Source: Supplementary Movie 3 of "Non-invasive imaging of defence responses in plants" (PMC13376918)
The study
The authors engineer plants that make their own light through the fungal bioluminescence pathway, with the luciferase gene placed under hormone-responsive promoters, and film them with consumer cameras during development, wounding and attack by pathogens or pests.

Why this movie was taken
It tests the salicylic acid reporter. Four-week-old transgenic Nicotiana benthamiana carry luciferase (nnLuz) under the WRKY70 promoter, which is activated by salicylic acid and repressed by jasmonates; the other pathway genes are always on. Four panels: infiltration with buffer (upper left, control), Pseudomonas savastanoi (upper right, hemibiotrophic pathogen), Pectobacterium carotovorum (lower left, necrotrophic) and Agrobacterium tumefaciens (lower right). The file list says "leaf", but each panel seems to show more than one leaf. Only the plants' own light is recorded, in false colour (dark purple low, yellow-white high; bar 63 to 1043, units not given). Exposures of 30 s, one every 30 min, for 48 h; clock in hours at lower right. No scale bar.

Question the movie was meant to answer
Does light from the salicylic acid reporter change after each infiltration, when and where, and does it differ between buffer and the three bacteria?

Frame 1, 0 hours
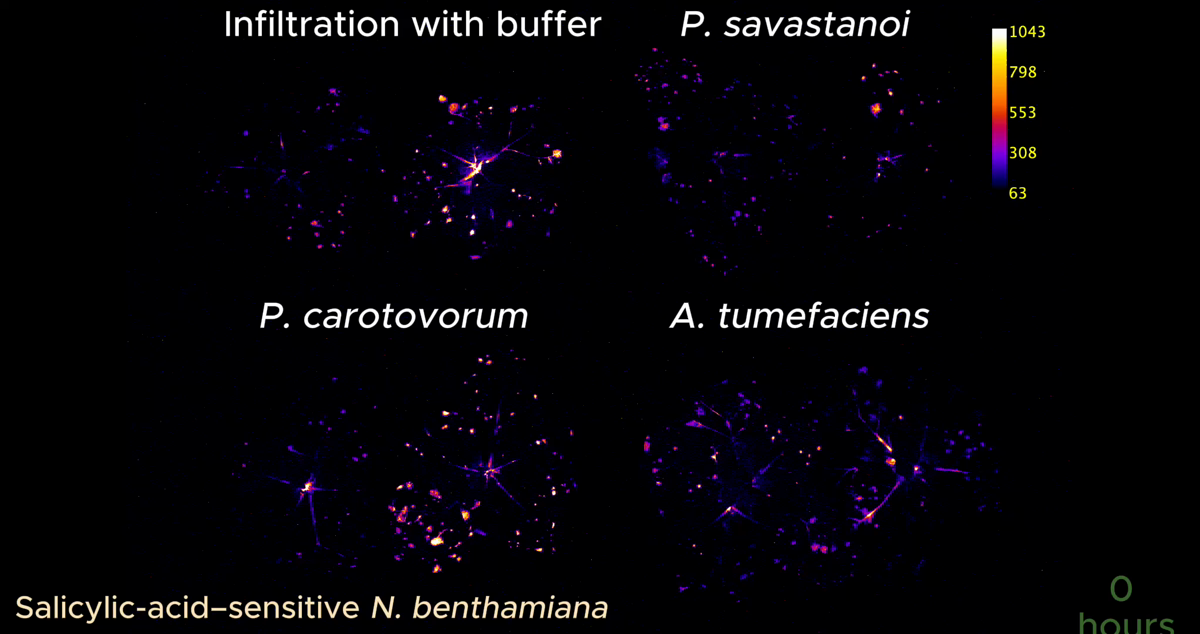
These N. benthamiana make light from their own metabolism: enzymes that are always on turn caffeic acid into hispidin and then 3-hydroxyhispidin, which the luciferase nnLuz oxidises with oxygen. Because the WRKY70 promoter drives nnLuz, a cell should brighten when salicylic acid signalling rises and dim when jasmonates repress the promoter, although substrate supply also affects the light. Salicylic acid typically supports defence against pathogens that feed on living tissue, and jasmonate against those that kill it, and the two branches are often antagonistic (PMC5570282). The experiment asks whether the three bacteria push this balance differently from buffer.

At 0 hours the reporter is low across most of the leaf blades. Each panel appears to hold two rosettes, perhaps with a third shoot among the A. tumefaciens plants. Their petioles radiate from star-shaped centres that glow in several plants, probably from basal promoter activity or rich substrate in young shoot tissue and veins. Small bright foci dot the leaves in every panel, buffer included, so they cannot be read as pathogen recognition. There are tens of them on most plants, too many for syringe sites, which in the paper's companion movies number about two per leaf. They are more likely small pre-existing lesions or patches of stressed cells.

Baselines differ: one buffer plant has the brightest centre, while the P. savastanoi plants start dim. Each plant must therefore be judged against its own start.

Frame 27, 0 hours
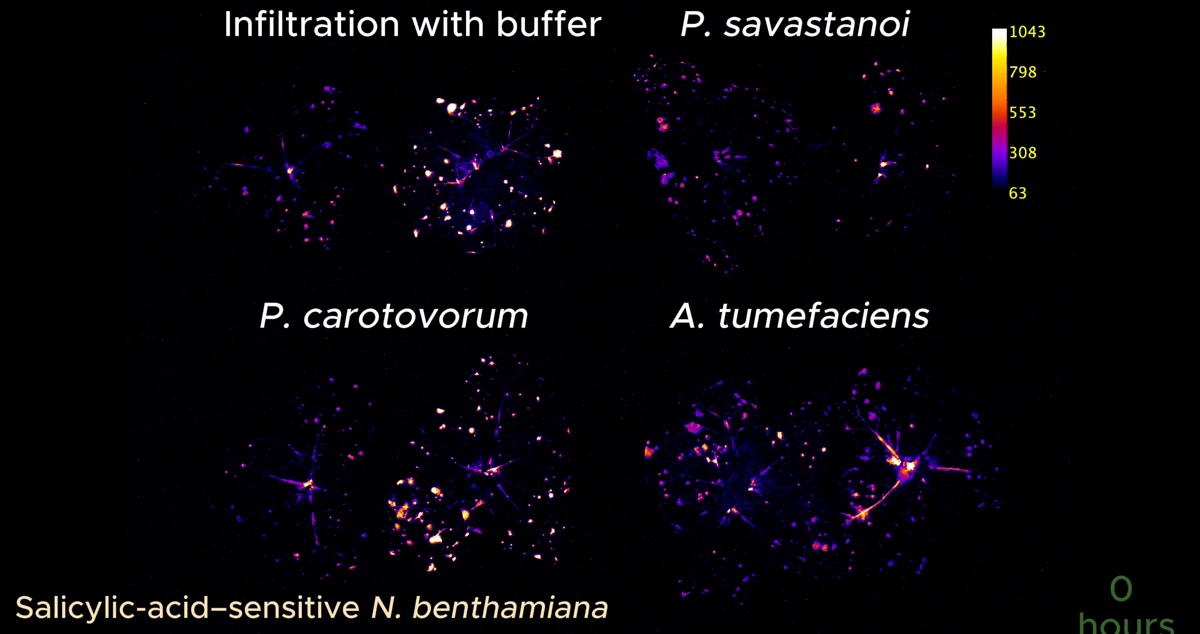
The plants are responding first to being infiltrated, not yet in a way that identifies the bacterium. Over these first two hours or so, light from the leaf foci roughly doubles in both A. tumefaciens plants and one P. carotovorum plant, rises by about half to two-thirds in the brighter buffer plant, the other P. carotovorum plant and one P. savastanoi plant, and hardly changes in the second P. savastanoi plant. Because buffer alone raises it, handling, damage or fluid in the air spaces is the likely trigger. In sister plants with constitutive luciferase, total light instead falls by about a quarter to a third over the same hours in every treatment, so a general gain of substrate or oxygen is a poor explanation, though a local one remains possible. Early promoter activation in already stressed cells may contribute.

The shoot centres do not change together. The bright buffer centre fades steadily to about half, while its neighbour's doubles, mostly in one step. The centre and petiole bases of one A. tumefaciens plant more than double between about 1 and 2 hours. That could be a signal reaching young tissue, but its neighbour rises less, and leaf movement could also cover or expose a glowing apex. No salicylic acid response specific to a pathogen is established yet.

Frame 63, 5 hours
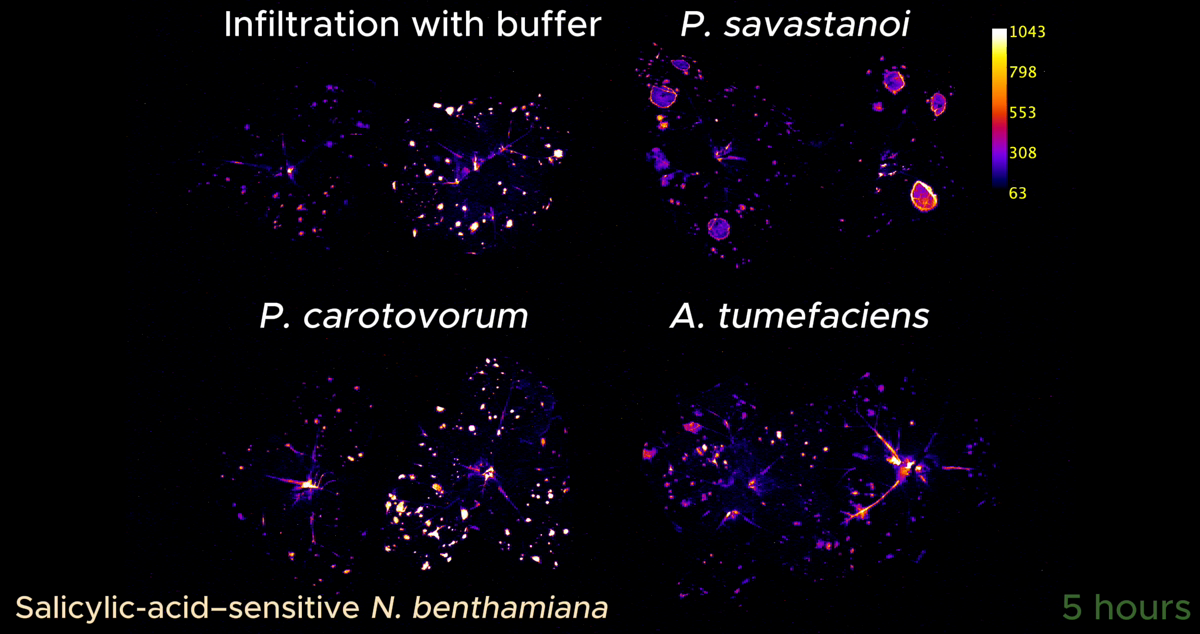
The tissue infiltrated with P. savastanoi has now mounted a local response that the other treatments lack. Six discrete rounded patches, in leaves of both plants, light up almost together between about 3 and 4 hours, one far more strongly than the rest. Their size and shape fit infiltrated zones.

Recognition of the bacteria likely raises salicylic acid and with it WRKY70-driven luciferase. In sister plants with constitutive luciferase the same treatment brightens its zones only mildly at this age, so a surge of substrate or oxygen is unlikely to explain patches that rise from near background to half the scale or more. The strongest patch brightens across its width, then its interior loses over a third of its light within about an hour and a half while its rim reaches the top of the scale. Central cells may be failing, losing oxygen or having the promoter repressed, while bordering cells remain active; light alone cannot show death.

Buffer and A. tumefaciens leaves form no such patches. With P. carotovorum, existing foci and shoot centres brighten, and one leaf blade begins to show a very faint diffuse glow beside its main vein, too weak yet to call a specific response.

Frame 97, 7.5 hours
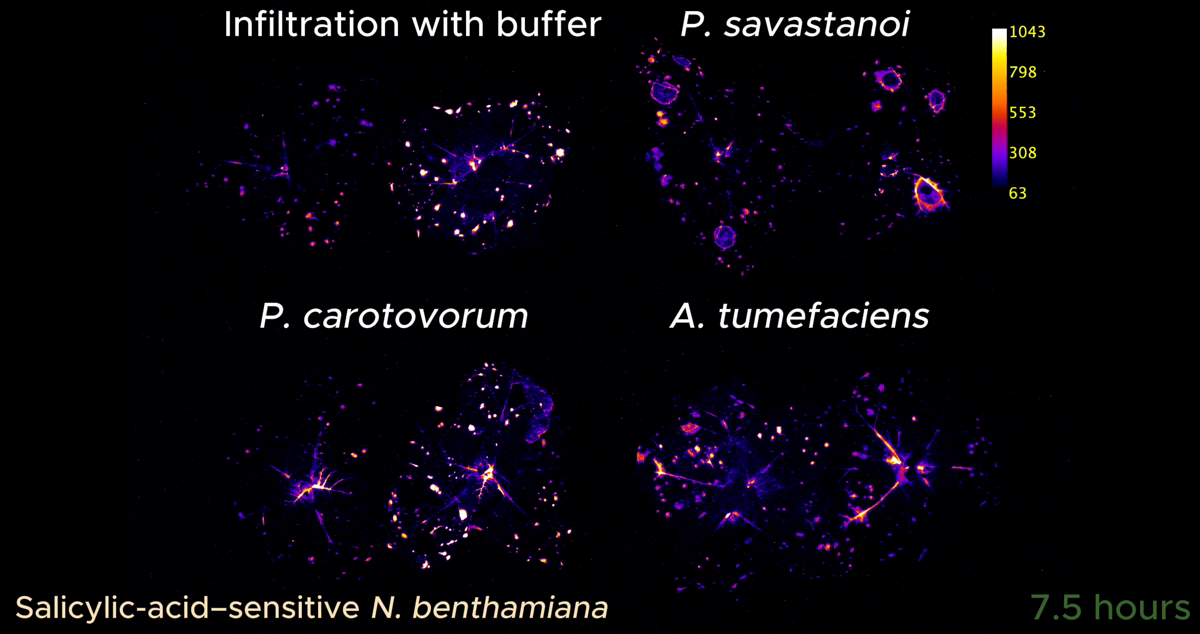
The P. savastanoi response is now concentrating at the edges of the infiltrated zones. In the strongest patch the interior drops to about a tenth of the scale while a bright rim persists, though less saturated than before, and smaller patches also become rings or fade. In sister plants with constitutive luciferase, P. savastanoi zones turn dark at about the same age, so repression of WRKY70 alone cannot explain the core. Its cells are probably dying, as in a hypersensitive response, or short of oxygen or substrate, while living border cells keep salicylic acid signalling and luciferase active.

The faint glow in one P. carotovorum leaf builds into a diffuse zone in the lamina beside its main vein, around a darker area. It is weak and in one leaf. A low-signal core would fit damage or jasmonate repression, but neither is shown. Foci fade fastest in a neighbouring leaf of that plant, which loses about half its light, so that leaf may already be failing.

In one A. tumefaciens plant, a vein and its junction near the leaf edge light up, without a patch. Buffer leaves still form no zones, and their foci decline modestly. Changes in shoot-centre outline partly reflect leaf movement.

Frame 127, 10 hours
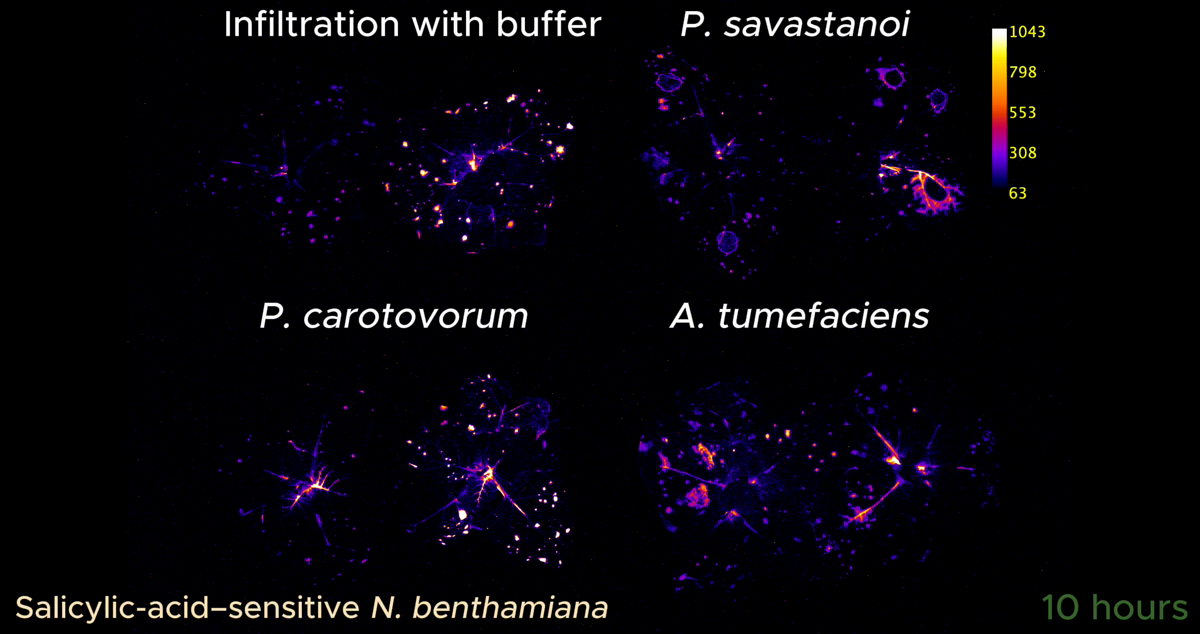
The strongest P. savastanoi response is now moving outward from the infiltrated zone. As its interior falls almost to background, the sharp rim becomes a broader, branched fringe, and the vein running from it toward the petiole brightens to the top of the scale. Surrounding living cells are probably raising salicylic acid signalling along the veins, though veins may also simply carry more substrate. The dark core fits collapsing tissue, without proving death. The other rings fade without branching, so this spread is confined to one leaf.

One A. tumefaciens plant now builds two mottled lamina patches: one emerges from near darkness and brightens steadily, the other grows around existing foci. This later response suggests slower or weaker recognition than of P. savastanoi, and its patchiness may reflect uneven infiltration. The vein junction lit earlier in that plant fades.

With P. carotovorum, infiltrated leaves are losing light. The foci of one leaf go out one after another, leaving only a few and a faint vein, a much larger loss than in buffer. In the leaf with the diffuse zone, that zone narrows and weakens. In sister plants with constitutive luciferase the P. carotovorum zones are dark by this age, so tissue failure is likelier than a fading hormone response. Meanwhile several veins near the shoot centre brighten. Buffer leaves still form no patches, and their foci keep declining.

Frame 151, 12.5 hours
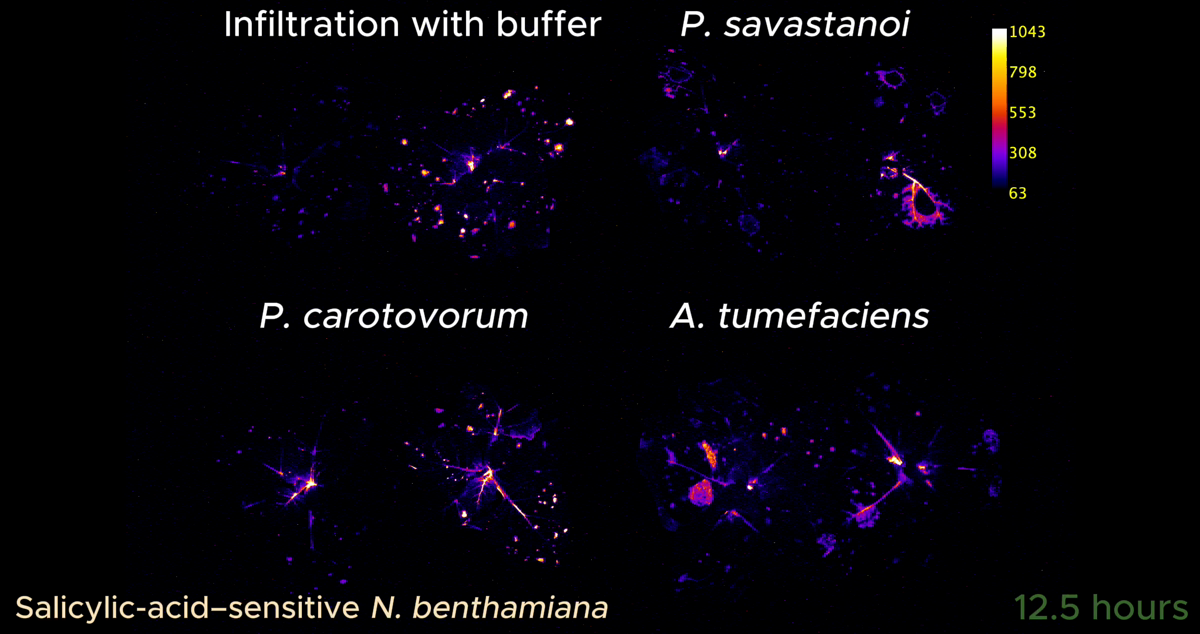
The tissue infiltrated with A. tumefaciens is now building the clearest new response, and both plants join in. In the plant that responded first, the mottled patches fill in steadily, one becoming a rounded, evenly lit zone. In its neighbour, weaker patches emerge around a vein junction near a leaf edge and in other lamina areas. Repetition across leaves favours recognition in the infiltrated zones over chance uneven infiltration. In sister plants with constitutive luciferase, A. tumefaciens zones also stay lit but show no such surge at this age, which points to promoter induction. Unlike with P. savastanoi, no dark core forms, so cells throughout the zones probably stay alive and keep making luciferase.

In the strongest P. savastanoi leaf, the dark core enlarges while the branched fringe persists, though leaf tilt may alter its outline. The visible bright stretch of vein toward the petiole becomes shorter, but the leaf is also moving, so this does not show signalling retreating. The weaker rings keep fading, one almost to background.

With P. carotovorum, the leaf that carried the diffuse zone folds in toward the shoot, drawing the zone and nearby foci with it, so it is probably wilting. Many foci dim or go out, but veins and shoot centres stay bright. Buffer leaves form no zones and their foci mostly decline.

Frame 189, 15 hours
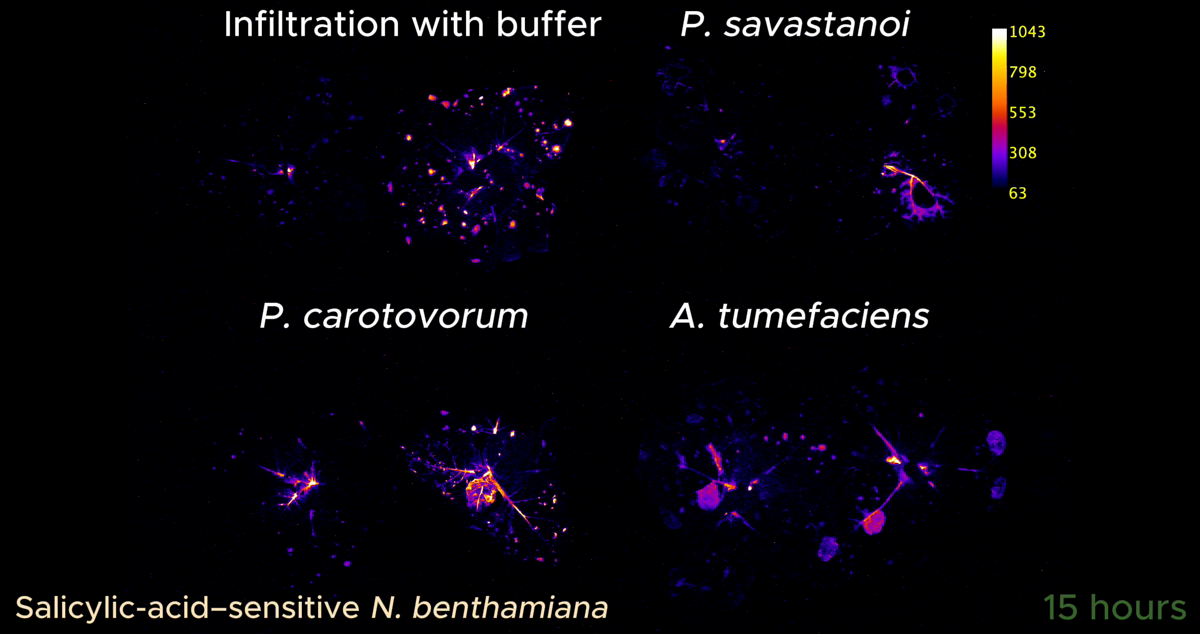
With P. carotovorum, one plant now mounts its strongest response, lighting the blade of a leaf beside the shoot centre. Its veins glow first, then the tissue between them brightens over the second half of the interval, with a network of veins and parts of the margin brightest. Salicylic acid signalling may be spreading from veins into mesophyll, or veins may be delivering more substrate. This young leaf lights up as older leaves of the same plant fold and go dark, so it may be reacting to their rotting or to bacteria leaving them. The neighbouring plant does not match it, and without a known infiltration site the response cannot be called local or systemic. The older diffuse zone nearly vanishes with its collapsing leaf.

A. tumefaciens zones in the slower plant, which reach half their brightness at about 13 to 14 hours, consolidate into rounded, filled discs, while the first plant's patches dim without hollowing. This supports staggered induction in tissue that probably remains alive.

In the strongest P. savastanoi leaf, the fringe weakens but the bright vein again reaches further toward the petiole, though leaf movement could contribute. Some buffer foci brighten again, reversing their decline, but no zones form.

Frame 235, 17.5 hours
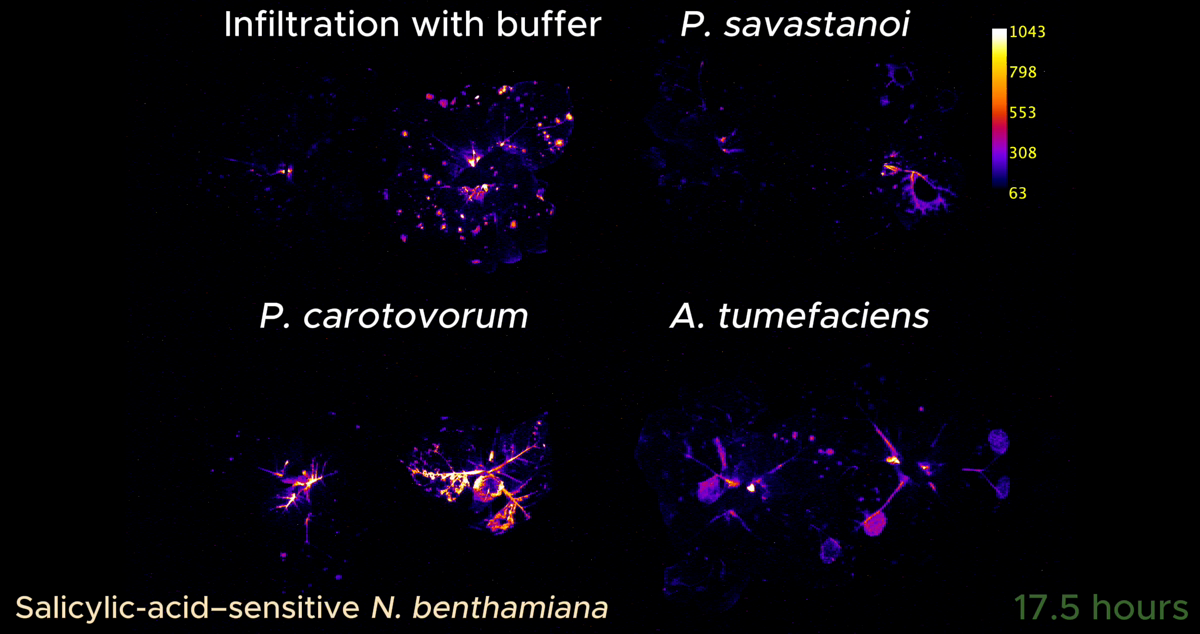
In one P. carotovorum plant, the response is now spreading through several leaves. Light extends along the main vein of the leaf below the first bright one, then fills its side branches and the tissue between them. Another leaf brightens along its midrib and side veins, and a vein in a third lights up late. This vein-first order strengthens the idea of vascular spread, by moving bacteria, a defence signal or extra substrate. The first leaf's interior dims inside a bright margin, so its cells may be failing, as soft-rot enzymes would cause, or the promoter may be repressed. The neighbouring plant brightens only in veins around its shoot centre.

The strongest P. savastanoi fringe and vein both weaken, so that spread is subsiding. Most A. tumefaciens zones dim modestly; some smaller ones become patchy, but none forms a sharp dark core. One buffer plant gains bright foci beside its shoot centre, perhaps exposed by leaf movement, but still forms no zones.

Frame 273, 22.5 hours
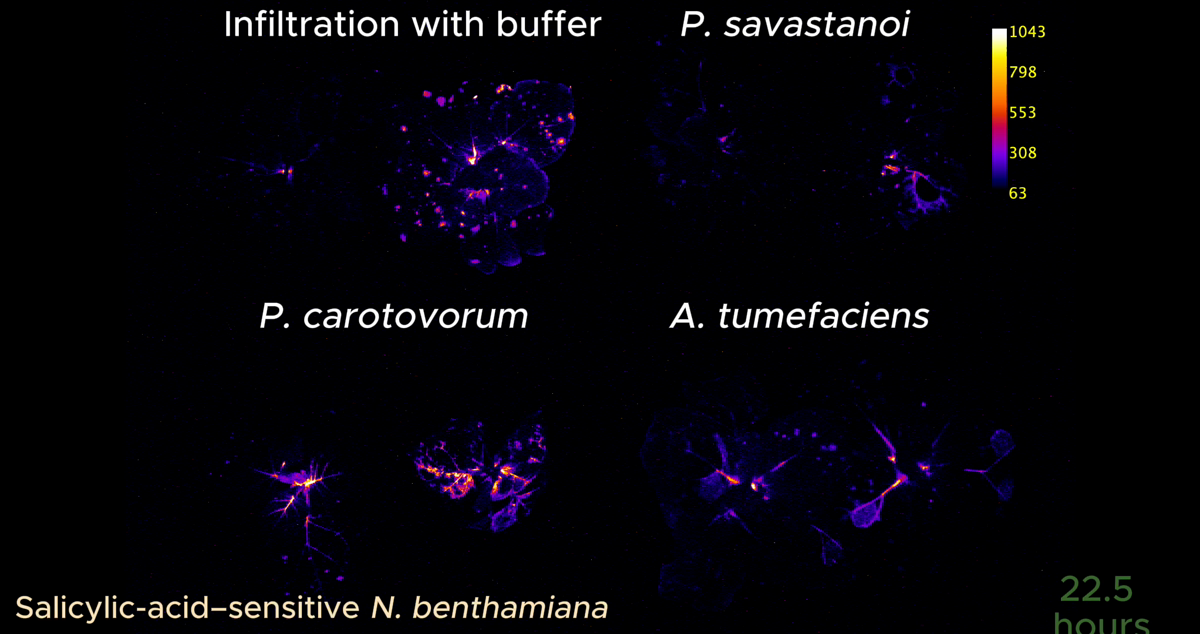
The P. carotovorum plant that lit up several leaves is now losing that response. The leaf beside its shoot centre and the one below it dim first, then the long bright main vein breaks up. By 22.5 hours its continuous vein network has become scattered fragments. Salicylic acid signalling may be ending, or jasmonate may be repressing WRKY70. The ragged loss would also fit soft-rot enzymes destroying veins and mesophyll, but light alone cannot show which. The neighbouring plant keeps its shoot centre bright and gains light along a branching vein, without its blades filling in.

A. tumefaciens zones fade further, most of them to a weak glow, and some discs now keep more light at the edge than inside. In one leaf the vein toward the shoot brightens as its zone dims, perhaps through vascular signalling or substrate supply. The P. savastanoi fringe and vein keep subsiding around the dark core.

Many buffer foci dim too, so falling substrate or a daily rhythm may contribute to the declines. Faint buffer leaf margins appear, but no zones.

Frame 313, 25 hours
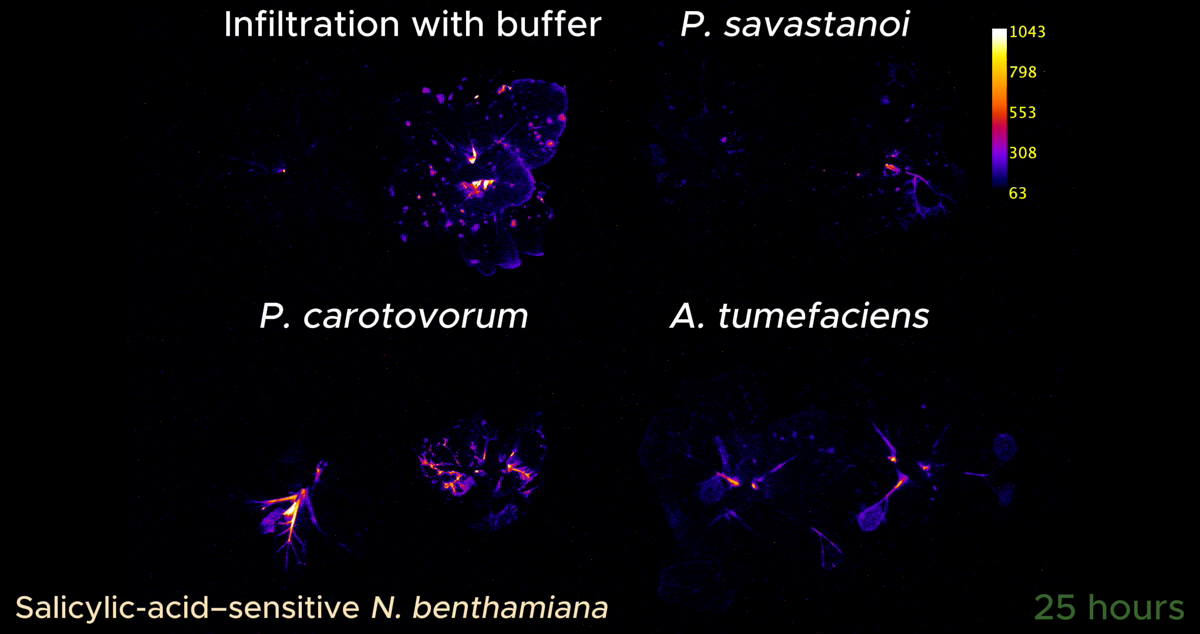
With P. carotovorum, the less affected plant now appears to lose mechanical support. Its shoot centre keeps a stable pattern until late in the interval, then abruptly swings over, the glowing petioles and veins all pointing one way from a thin stalk. The other plants stay in place, so collapse of a stem rotted by pectin-degrading enzymes is likely, though not proven. Its saturated patch arrives in the same step and may be tissue newly turned into view, not new salicylic acid signalling. In its neighbour, vein fragments persist while the lowest leaf fades.

The P. savastanoi fringe breaks into dim strands and its dark core narrows, perhaps as the leaf folds or shrivels. A. tumefaciens zones keep fading, but the small discs that had brighter edges now glow weakly and evenly, arguing against a dead centre.

Buffer foci mostly dim, while tissue beside one shoot centre brightens steadily to saturation without any bacteria, so shoot-centre light is a poor measure of pathogen response.

